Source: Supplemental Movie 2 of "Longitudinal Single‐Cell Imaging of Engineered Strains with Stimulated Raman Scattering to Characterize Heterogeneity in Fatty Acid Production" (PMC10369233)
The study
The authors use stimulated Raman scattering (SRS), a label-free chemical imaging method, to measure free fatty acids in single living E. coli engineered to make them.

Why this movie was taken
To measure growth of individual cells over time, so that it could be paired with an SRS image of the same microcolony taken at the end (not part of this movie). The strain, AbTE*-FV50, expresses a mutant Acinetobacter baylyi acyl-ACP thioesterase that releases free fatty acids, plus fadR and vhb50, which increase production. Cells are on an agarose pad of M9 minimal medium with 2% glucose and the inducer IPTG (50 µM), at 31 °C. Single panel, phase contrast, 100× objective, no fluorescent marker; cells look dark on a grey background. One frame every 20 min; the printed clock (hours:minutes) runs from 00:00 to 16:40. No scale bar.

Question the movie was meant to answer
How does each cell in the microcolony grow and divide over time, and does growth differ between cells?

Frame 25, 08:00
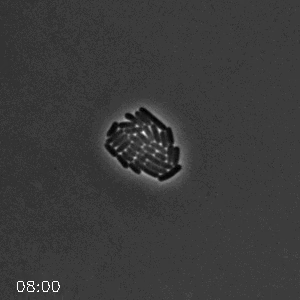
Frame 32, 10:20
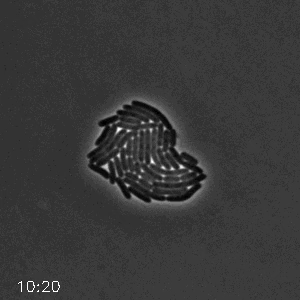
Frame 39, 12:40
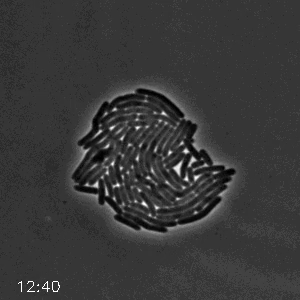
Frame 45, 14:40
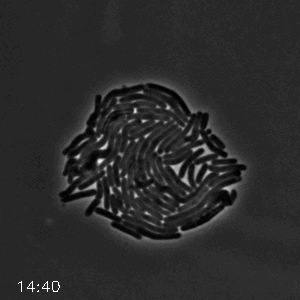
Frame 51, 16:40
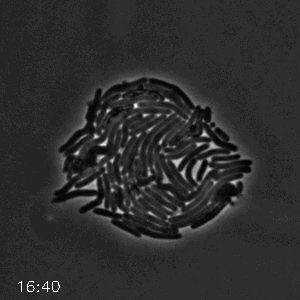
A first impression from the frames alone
Rods across the colony seem to lengthen as growth slows. Frames show many visible rods at 12:40 and 16:40 that are longer and more curved than the short cells at 08:00, while footprint expansion falls. Established knowledge: E. coli entering nutrient limitation normally shortens by reductive division, so longer cells during slowing run against the simple depletion explanation. Inference: septation may lag elongation colony-wide because diverted acyl chains or free fatty acids disturb the envelope or division machinery. Closed septa in pale interior cells may be hard to see, which could mimic this.

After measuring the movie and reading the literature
Fatty-acid-making bacteria lengthen as division becomes rare
In 3 of 3 phase-contrast colonies of one fatty-acid-making E. coli strain, many rods become longer after about 8 to 10 hours because they keep growing with few divisions, something the paper's own length plots already show and whose cause was not tested.

What cannot be settled comes first: no matched non-producing colony was filmed, so the cause of the lengthening is untested. What is seen is that rods lengthen in 3 of 3 phase movies of this strain.

In the main movie, short rods at 8 h give way to many long, curved rods by 12-17 h. Rods whose outline passed shape tests have a median of 16.9 px at 8 h (n=11) and 25.6 px at 16:40 (n=31), with ups and downs between. One upper-arc rod grows from about 32 to 51 px without dividing. Movie 4, the easiest to resolve, goes from 17.5 (n=46) to 31.5 px (n=29), and Movie 3 from 15.0 (n=22) to 24.8 px (n=18). In Movie 4 about three rods visibly divide at frames 32-34, after which one followed daughter lengthens from about 11 to 36 px with no constriction. Septa were visible there, so hidden septa are an unlikely main account.

Several measurements went the other way. A first segmentation showed no rise in the main movie and a fall in Movie 3, and isolated objects in Movie 4 became shorter; both break up or leave out long rods, but they stand as failed tests. Short objects also persist: the main movie's lower quartile falls from 16.4 to 13.4 px, and the authors' plot retains some 1-2 um cells. The claim is therefore 'many cells', not the whole colony. I also withdraw a timing correction: expansion slows in steps and, in Movie 4, during the lengthening, so the first reader's 'as growth slows' is fair.

The observation is already in the paper. Fig. 5c plots length for 68 cells of this colony, and Fig. S17c-d the other two. The passages read compare high with low producers and do not remark on lost division. Figs S14-S16 and S18-S19 were not viewed.

Fatty acid disturbance is possible: partial inhibition of fatty acid synthesis upsets late division proteins. Against it, low producers lengthen too, and synthesis defects usually shorten cells. General expression burden or pad conditions explain the data as well. Wild-type rim cells looked short late on, but none was measured and the set-up differs.

Verdict: a real, already plotted observation with an unexplained division lag. Uninduced and dead-enzyme controls with a membrane dye and FtsZ marker are needed.

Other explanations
Hidden closed septa: against, 2 rods followed in Movie 4 stay smooth and septa are visible at frames 32-34 with the same imaging; in the pale interior of the main movie not excluded for individual cells. About 5-10% as the main account.
For the cause, if the division lag is accepted:
1. Burden of induced plasmids, IPTG or antibiotics, unrelated to fatty acids: low and high producers both lengthen; no direct test. About 35%.
2. Pad conditions (oxygen, acidity, drying, contact or compression): no matched non-producer. Confined E. coli become longer and narrower, but only by about 15% in length (PMC5938360). Movie 4 rods narrow (FWHM 6.75 px at frame 19, 5.0 at frame 51), though contrast falls from 79 to 55, so this may be optical. Against: loosely packed rim rods lengthen. About 30%.
3. Nutrient depletion alone: predicts shorter cells by reductive division (established knowledge). About 5%.

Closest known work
Nearest: PMC10369233 (source, opened): same cells and same lengthening, plotted in Figs 5c and S17c-d. Nothing is left as new in the observation; only the unremarked division lag, whose cause is open.
PMC5825171 (opened at passages): partial fatty acid synthesis inhibition impairs late division proteins; also says synthesis defects shorten and narrow cells. Differs: lost synthesis, not a thioesterase, and the length change is usually opposite.
PMC3549993 (opened at keywords; membrane and viability damage from its abstract): no elongation found at the words searched.
PMC3524773 (opened at keywords): A. baylyi thioesterase production; no match for morphology words.
PMC5938360 (opened at passages): confined E. coli longer and narrower, a small effect.
Searches cover titles and abstracts only, so absence of a report on elongated thioesterase producers is weak evidence.

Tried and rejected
Full watershed: no rise in the main movie and a fall in Movie 3; rejected because the overlay cuts continuous rods. Isolated components in Movie 4: median fell 18.5 to 12.9 px; rejected for length as clumped rods are excluded. Both run against my reading. Withdrawn: my earlier claim that lengthening precedes slowing, since expansion had already eased from 1.6 to 2.26 h in the main movie and slows during lengthening in Movie 4. Withdrawn: 'colony-wide' and '2-3 times longer' as my own measurements. Wild-type comparison: impression only.

